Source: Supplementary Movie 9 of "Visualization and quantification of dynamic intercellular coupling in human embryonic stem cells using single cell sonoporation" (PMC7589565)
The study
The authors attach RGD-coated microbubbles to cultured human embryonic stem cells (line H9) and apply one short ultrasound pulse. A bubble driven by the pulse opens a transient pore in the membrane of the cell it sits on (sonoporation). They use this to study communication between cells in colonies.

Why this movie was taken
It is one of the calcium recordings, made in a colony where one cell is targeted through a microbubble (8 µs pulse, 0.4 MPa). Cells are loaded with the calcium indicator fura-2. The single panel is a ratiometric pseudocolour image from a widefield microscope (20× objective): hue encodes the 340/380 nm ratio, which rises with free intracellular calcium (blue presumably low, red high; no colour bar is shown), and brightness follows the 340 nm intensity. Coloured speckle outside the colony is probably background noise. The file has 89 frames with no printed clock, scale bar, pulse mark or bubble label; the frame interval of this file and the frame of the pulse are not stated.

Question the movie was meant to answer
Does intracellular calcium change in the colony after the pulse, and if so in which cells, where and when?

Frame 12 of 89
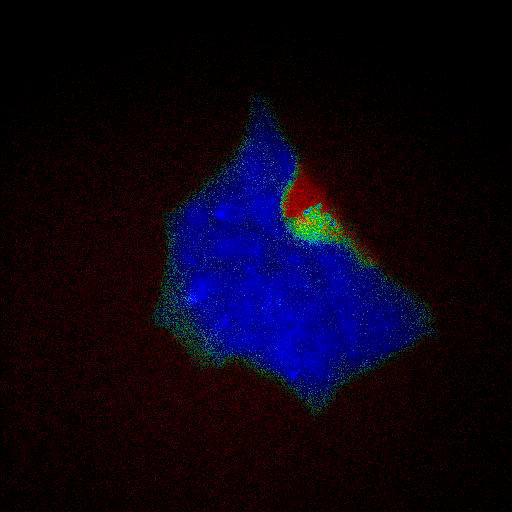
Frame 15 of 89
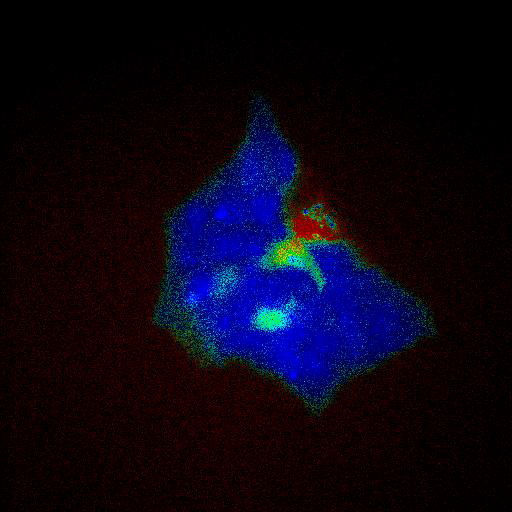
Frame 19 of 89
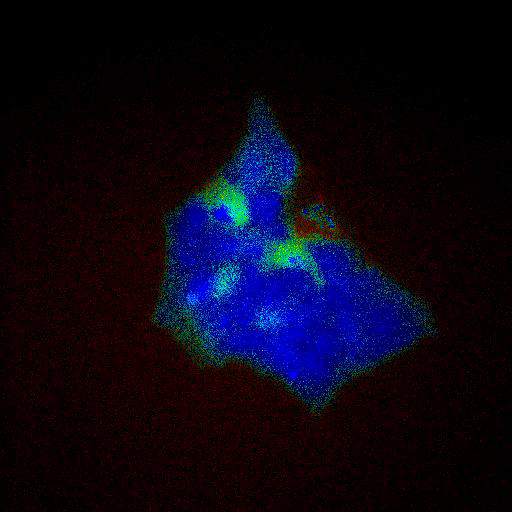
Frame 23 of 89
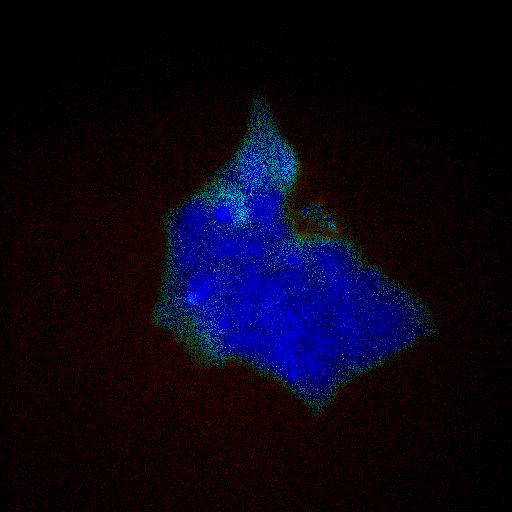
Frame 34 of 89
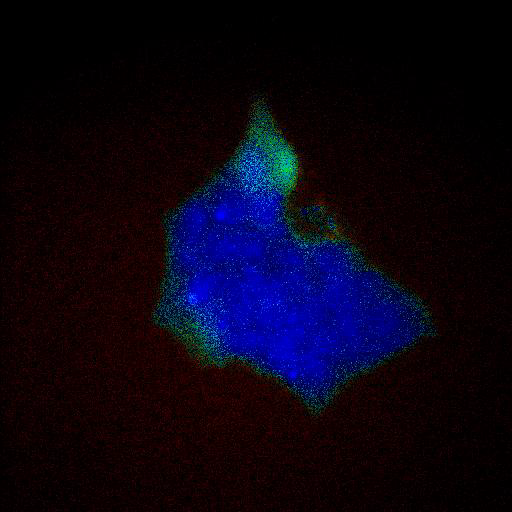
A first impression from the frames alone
Calcium recruitment skips cells and leaves low-calcium gaps between responders. Frames show strong, separate responders (deep patch from about frame 14, left-flank patch from 15, upper-left group from 17) with low-ratio cells between them, some nearer the injury. A simple diffusing front acting on equal cells should not skip near cells. Inference: cells may differ in purinergic receptors, store filling or cell-cycle state, or a sub-threshold relay may run through the quiet cells.

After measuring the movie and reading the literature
Calcium wave skips cells in stem-cell colony
After one cell in a human stem-cell colony was punctured with ultrasound, calcium rose within seconds in scattered patches while some nearer patches stayed quiet; this is real in this one colony, and the authors already describe and plot it as a "discontinued" wave.

The cause of this pattern cannot be tested here: there is one colony, one pulse and no blocker, repeat or membrane label. What can be tested is the pattern.

When one cell at the colony edge is opened by a bubble, calcium appears in islands. The injured cell lights up at frame 11. By frame 14 a ribbon below it and a separate deep patch are rising; the left flank follows at 15 and the upper-left group at 16-17. During frames 14-20, 4 of 9 quiet patches lie nearer the injury than the farthest responder, and 4 or 5 do so over all thresholds tried. The cleanest is the band between ribbon and deep patch, where a line drops to zero and climbs again. That band is as bright with dye as the responders.

Several measurements speak against a strict skip. The quiet patch nearest the injury is late rather than silent: it creeps up from frame 18 to 0.38 at frame 88, either truly or as blur from the slowly rising top cells. Other gaps show tiny rises above noise. Over the whole colony, response size still falls with distance, and onset increases weakly with it. The left-flank gap is partly filled, and two of the four nearer quiet patches are somewhat dimmer than the responders.

It does not repeat cleanly: 0 of 5 other movies. Movie 10 is a filled wave, Movie 11 a contiguous patch, Movie 6 patchy but with several bubbles and pre-existing blue bodies. Movies 7 and 8, with separate cells, show calcium only in the injured piece. Counting this one, 1 of 3 single-bubble connected colonies skips.

The paper already says so. Its legend calls the wave discontinued, its text says timing does not follow position and that some surrounding cells do not respond, and Figure 8B maps the same islands and gaps. The authors favour uneven gap junctions and reject diffusion because responses are discrete. That argument assumes equal cells; about a fifth of urothelial cells answer uniform ATP slowly or not at all, and astrocyte waves use both routes. Yet non-touching neighbours stay silent in Figure 7C and Movie 8, which counts against diffusion.

So the observation holds for this colony and time window. Unequal patches are the reasonable inference; receptor, store and cell-cycle causes are untested. Nothing of substance is new beyond the source paper, and interest is low.

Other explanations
None of 1-4 can be separated here; percentages are judgement.
1) Patchy gap-junction network (authors): about 35%. FOR: variable dye coupling in the paper; in the non-contact controls the wave stays in the injured piece. AGAINST: an in-plane junctional route to the isolated deep patch must cross quiet cells.
2) Diffusing extracellular nucleotide with unequal sensitivity: about 30%. FOR: near-simultaneous far onsets; uneven ATP responses elsewhere. AGAINST: no rise in non-touching neighbours from 3 to about 88 µm, nor in Movie 8. The authors' own argument against it (discrete cells) assumes equal cells.
3) Relay with a sub-threshold step in gap cells: about 20%. FOR, weakly: the 0.045 rise in the ribbon-deep gap starts at frame 15 with the ribbon. AGAINST: scattered light gives the same.
4) Out-of-plane or overlapping cells link the islands: about 10%; untestable in widefield.
5) Display, blur or poor loading makes the whole pattern: under 5%. AGAINST: the clean ribbon-deep dip and bright key gaps. FOR, in part: two of the four nearer quiet patches are somewhat dimmer than the responders.

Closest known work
Nearest: PMC7589565 (the source, opened): same colony, same finding, mapped and plotted. Left as new: only a gap-patch measurement, including the late rise of the gap nearest the injury, which is a detail.
PMC4387530 (opened): urothelial sheets with non-responding and slow cells under uniform ATP and after scratching. Same: unequal answers among like cells. Differs: cell type, stimulus, no skipping path.
PMC5640625 (opened): astrocyte waves by gap junctions near and ATP far; cites earlier discontinuous calcium distribution (Enkvist and McCarthy 1992, not opened). Differs: astrocytes, drugs used.
PMC8601605, PMC3997029, PMC4126407 (abstracts only): gap-junction-linked subpopulations and coupling topology shape wave patterns.

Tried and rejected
Colour scale or blur hiding a normal rise: rejected for frames 14-20, but the gap nearest the injury does rise later. Unloaded gaps: rejected for the two key gaps, less firmly for the two dimmer ones. Method always giving gaps: rejected by Movie 10. Hand-placed spots that rose, (270,290) 0.27, (240,240) 0.27 and (300,300) 0.20: the ribbon-deep profile and automatic patches put the quiet core elsewhere, so these were dropped as gaps; they show that gaps are narrower than they look. My earlier counting of Movies 6 and 7 as partial repeats is withdrawn. Threshold dependence: 12 pairs give 4 or 5 nearer quiet patches. Plain hue map: poor over the dim red injury, replaced.

